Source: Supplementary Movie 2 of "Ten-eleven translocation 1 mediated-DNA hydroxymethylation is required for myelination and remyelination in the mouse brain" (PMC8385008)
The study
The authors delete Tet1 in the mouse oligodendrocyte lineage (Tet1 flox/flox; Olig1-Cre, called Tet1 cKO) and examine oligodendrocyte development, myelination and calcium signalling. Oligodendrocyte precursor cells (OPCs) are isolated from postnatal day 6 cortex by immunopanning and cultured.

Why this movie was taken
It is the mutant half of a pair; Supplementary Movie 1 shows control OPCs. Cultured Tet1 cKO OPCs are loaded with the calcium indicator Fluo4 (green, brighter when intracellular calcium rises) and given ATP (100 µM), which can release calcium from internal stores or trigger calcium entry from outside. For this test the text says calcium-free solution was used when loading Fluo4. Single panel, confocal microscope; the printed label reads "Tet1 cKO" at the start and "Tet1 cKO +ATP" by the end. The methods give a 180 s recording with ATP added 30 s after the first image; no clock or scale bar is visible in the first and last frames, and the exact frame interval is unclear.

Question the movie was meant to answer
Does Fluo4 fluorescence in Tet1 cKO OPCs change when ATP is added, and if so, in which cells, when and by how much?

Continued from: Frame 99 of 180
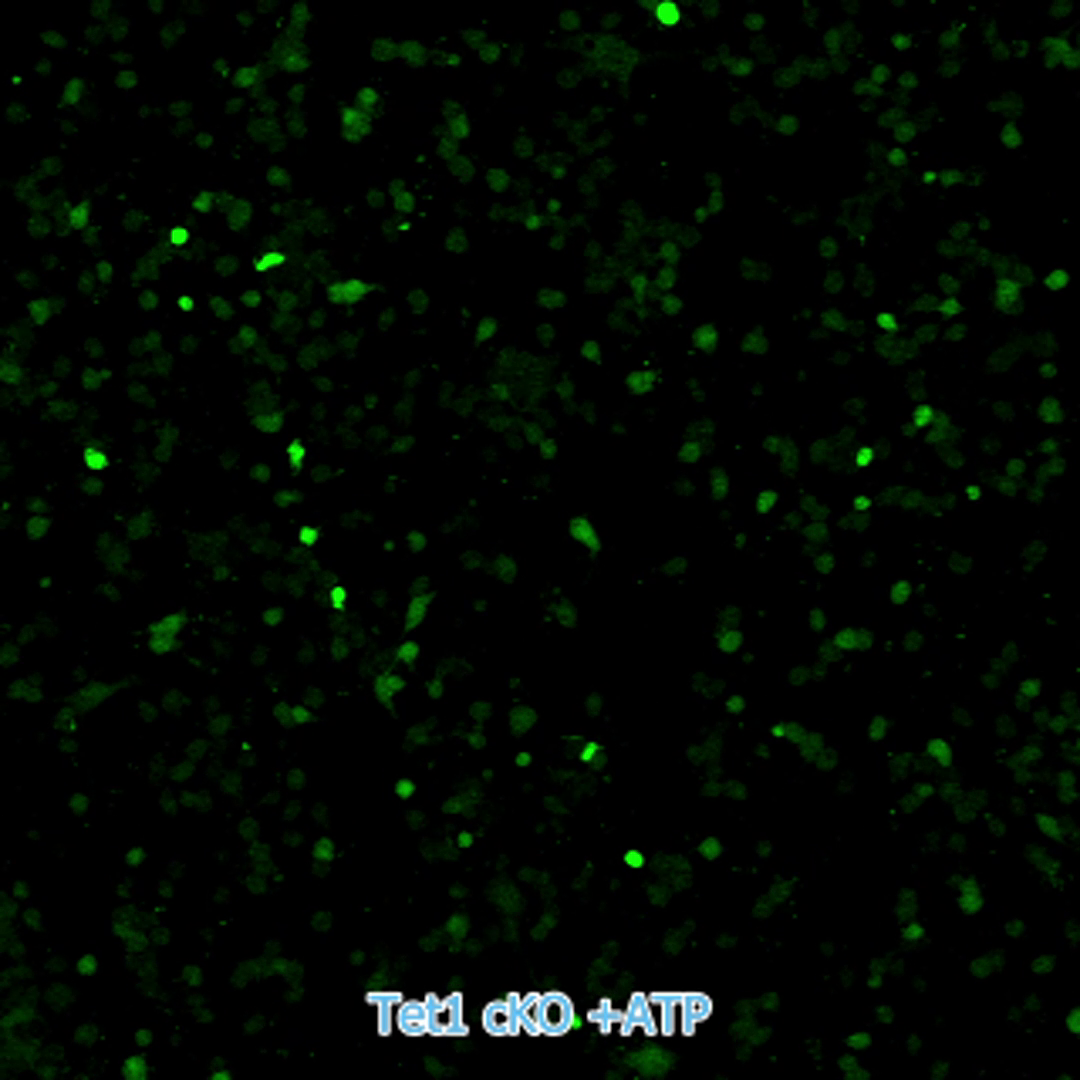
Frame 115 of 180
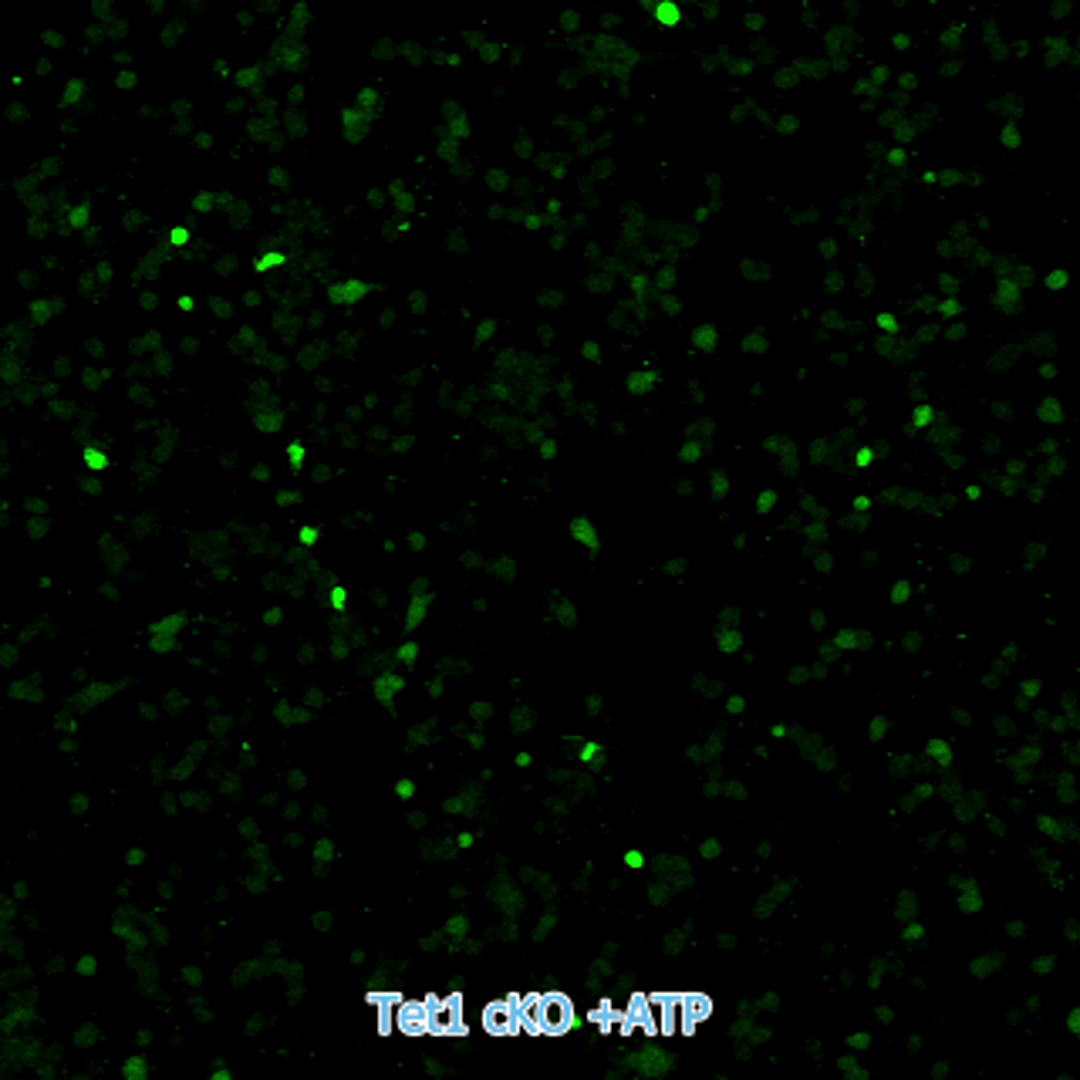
Calcium clearance continues across the mutant precursors, and no further cells join. The cell near the top that fired a second time peaks again near frame 104, lower than its first peak, and then starts to fall. A smaller second release fits partly refilled stores or partly desensitised receptors. The rounded cell that stepped up at frame 97 keeps its new level.

A cell at the upper right edge, one in the upper centre, a lower-central responder and the cluster at lower right lose signal. In the upper left, several moderately bright cells fade in small steps. The large central cell also loses ground, by about a sixth of its signal, while one half of the process-bearing upper-left body and several rounded cells right of centre change little. The two halves of that body now fade at different rates, as two separate cells would.

This unequal decline still favours pumps outpacing fading release, with IP3 signalling or entry probably lasting longer in the persistent cells. Many faint cells that never responded are also slightly dimmer, so some bleaching or dye loss may add to the decline.

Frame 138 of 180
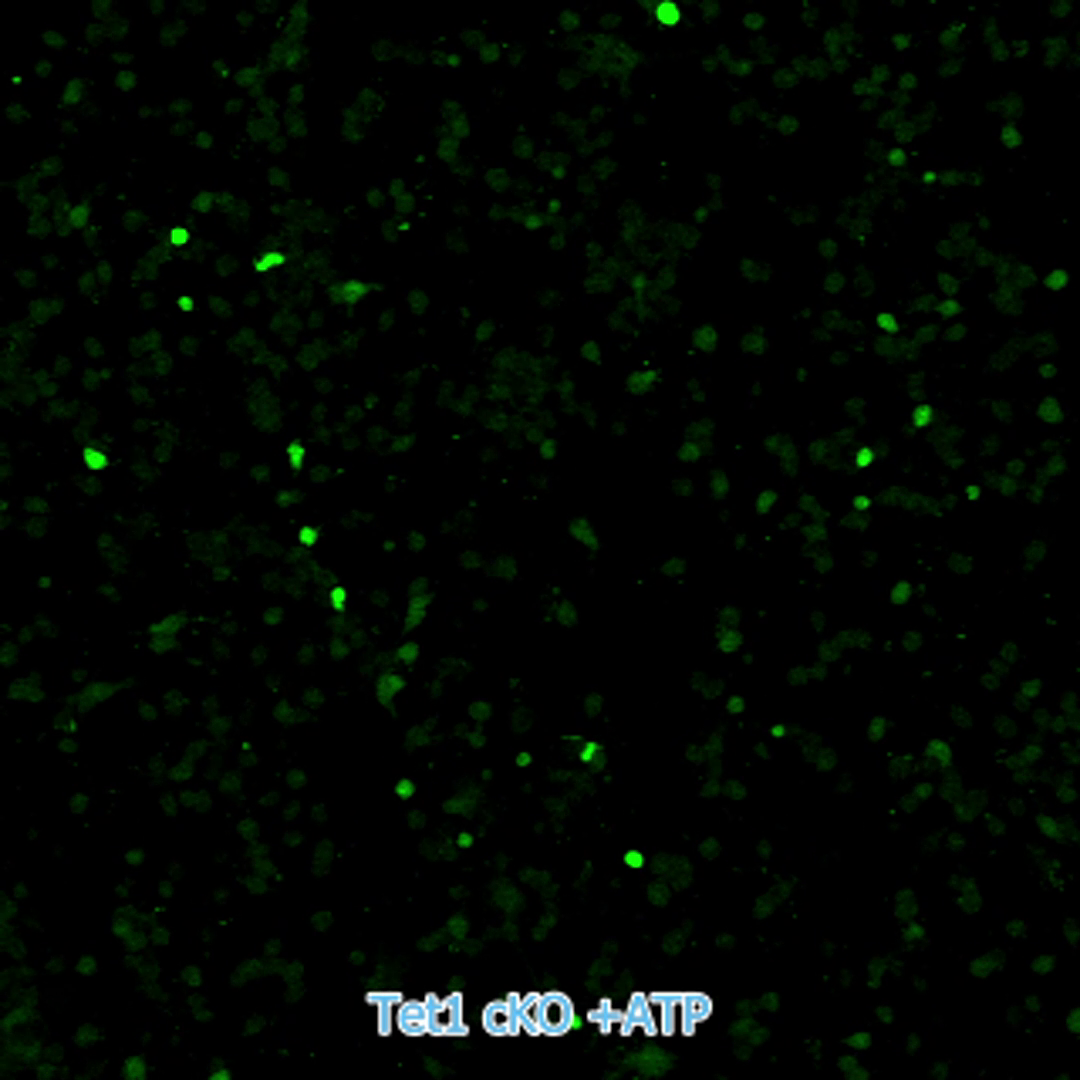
The longest-lasting calcium responses in the mutant precursors are now giving way to clearance too. The large central cell loses about half of its remaining signal through this interval, faster than before, and both halves of the process-bearing body in the upper left dim, one more than the other, though they remain above most of their neighbours. The cell that fired twice near the top falls back almost to rest. Other responders nearly merge with the resting cells: a touching pair in the upper left, a cell left of centre that fades mainly by frame 127, and several on the right and lower right. Release or entry is probably running down in these cells, letting pumps return calcium to the ER or out of the cell.

The decline remains uneven. A process-bearing cell in the lower centre and several rounded cells on the right keep most of their signal, so uniform bleaching alone cannot explain it, although it may contribute to the slow, widespread dimming.

One exception is a small dim cell near the left edge, whose Fluo4 had been sinking since ATP arrived and now recovers part of that loss by frame 138. Apart from it, no new or repeat rise appears with ATP presumably still in the bath, which would fit desensitised receptors, depleted stores or ATP breakdown.

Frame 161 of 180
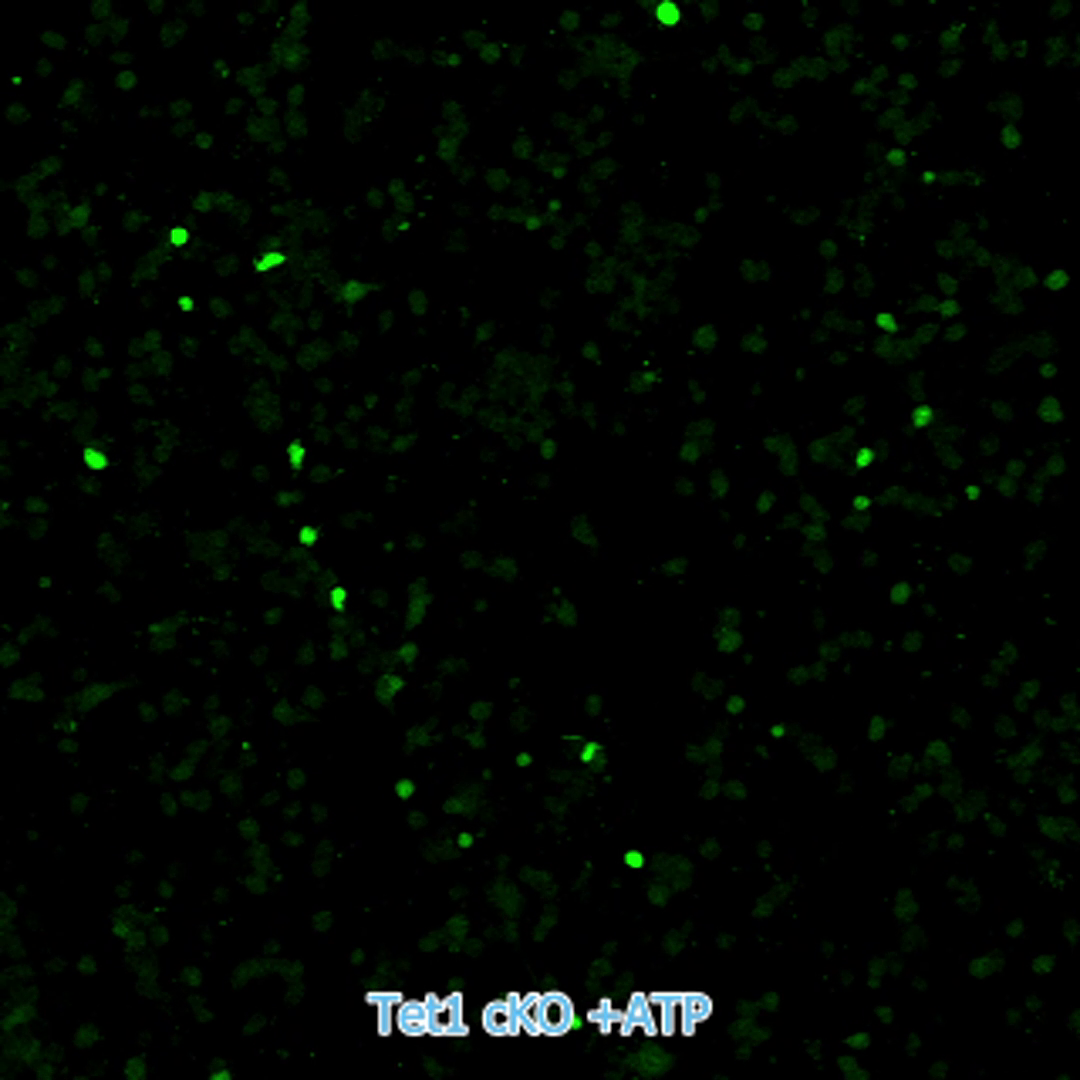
Most remaining responders among the mutant precursors complete their return toward baseline. The elongated central cell fades gradually and reaches its pre-ATP level by about frame 161, and the process-bearing body in the upper left keeps dimming, which fits pumps slowly outpacing residual release or entry.

A cell just above the centre and a process-bearing pair at lower left decline just as smoothly. By frame 161 small bright points stand out in and beside them, but the same points were there before ATP. The response had merely outshone them, so this is ordinary recovery of the cell body next to small dye-rich spots, perhaps debris or dye trapped in organelles, rather than a sign of leaking membranes.

Several rounded cells on the right, and the brightest unresponsive cells, change little. This again argues against uniform bleaching as the main cause, although it may add to the slow dimming. The persistent signals could reflect lasting calcium elevation or heavy dye loading. A small dim cell in the upper left starts a weak rise after about frame 150, so a rare late event is still possible.

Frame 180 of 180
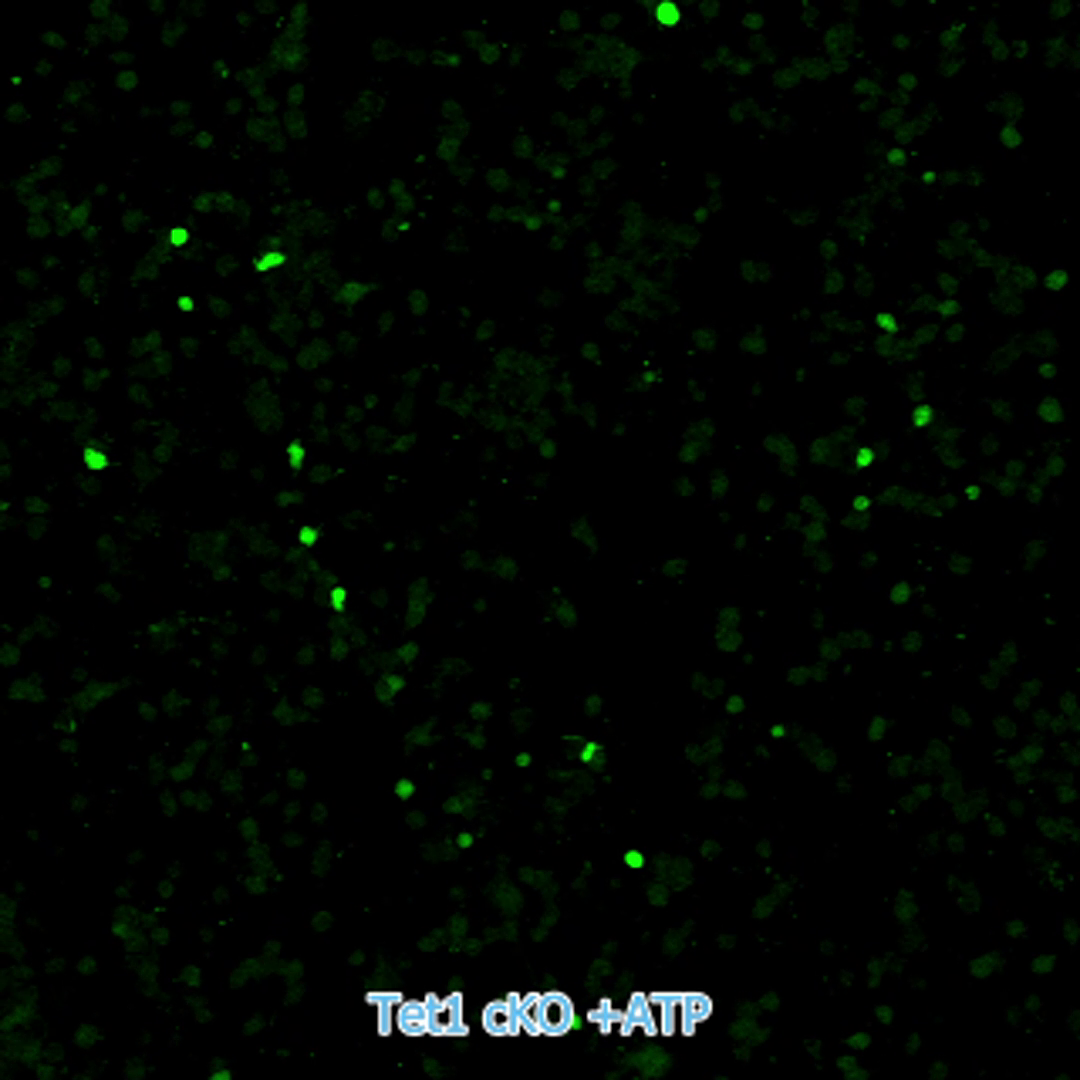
By the end of the recording, nearly nine in ten of the mutant precursors that responded to ATP have returned close to rest, and the last few are still clearing calcium. The process-bearing body in the upper left and the pair in the lower left fade further, and a rounded cell right of centre sinks toward its neighbours. The cell just above centre is back at its resting level, leaving only the bright points that stood beside it before ATP. One small dim cell in the upper left finishes a weak, very late rise around frame 176. The brightest unresponsive cells persist.

Overall, cells lacking TET1 can still raise calcium after ATP. Roughly 180 did so, under a third of the bodies that can be separated, mostly between frames 31 and 58, with staggered onsets and mostly slow recovery, while the others never clearly responded. One cell gave a clear second transient; the rest gave single ones. That shows a working pathway in a subset, probably P2Y–IP3 store release, though calcium entry is not excluded. Whether fewer cells respond, or respond more slowly, than normal is a question for the control movie and each cell's baseline-normalised trace.

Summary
Oligodendrocyte precursors keep cytosolic calcium low by pumping it into the ER or out of the cell. ATP can raise it through P2Y receptors, IP3 and ER release, or through P2X entry. Tet1 cKO cells held steady, mostly dim Fluo4 signal until about frame 30, when a small shift of the field probably marks ATP (about 30 s if frames are one second apart). The label, which changes at frame 21, leads it. The first cells brightened between frames 31 and 33. Recruitment then spread across the field, at first mostly on the left, and was 95% complete by frame 58; the summed signal peaked near frame 56. Early responders jumped within two or three frames, late ones climbed over about ten, and touching neighbours often fired apart or not at all, so most responses need no relay. Clearance dominated by frame 77. Recovery was smooth and slow, with a responder typically staying above half of its rise for about 46 frames. By frame 180 nearly nine in ten were near baseline. One cell fired clearly twice and a few rose very late. Pumps probably outpaced fading release or entry; bright but unsaturated cells mostly kept their level, so bleaching added little.

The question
Yes: Fluo4 rises in roughly 180 of some 660 separable bodies (about 30%), while the rest never clearly respond. Half-maximal onset has a median at frame 43, with 80% between about frames 35 and 54. The typical responder reaches about five times its displayed baseline, but the dark background is cut off in display, which inflates such ratios. The paired control movie, measured the same way, looks different: about 60–80% of bodies respond, depending on how small objects are treated, 80% of onsets fall between frames 33 and 41, the field peaks at frame 40, and signal falls to half about 19 frames after onset. So in this pair the mutant response is sparser, later, less synchronous and longer. One field each, possible differences in ATP mixing, cell health and display scaling mean this is not proof of a defect, and absolute brightness cannot be compared. Store release and entry are not separated here.

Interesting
First, onsets spread over nearly thirty frames in the mutant, even among neighbours, and the later they come the more slowly they climb. This is clear, and the control's tight onset makes it less likely to be a general feature of the assay; that weaker IP3-driven release sets it is plausible but unproven. Loss of the IP3 receptor ITPR2 does reduce ATP-evoked calcium in OPCs in calcium-free solution (PMC11132048). Fast perfusion with a tracer dye, then IP3 uncaging in both genotypes, would test it.

Second, repeat transients are rare: one clear case here, against about eighteen control cells with a second peak. Slower refilling of stores, weaker drive or differing culture maturity could explain this. Calcium chelation, and SERCA or store-operated-channel blockers, would separate release, entry and pumping.

Third, a few dozen cells are bright before ATP. The brightest barely change and some are at the detector's ceiling, but about seventeen smaller, less bright ones never respond and lose more than 40% of their signal, mostly after ATP arrives. Dye leakage from stressed cells or slow calcium clearance could do this; I cannot choose. A viability dye and a ratiometric indicator, in both genotypes, would distinguish these.

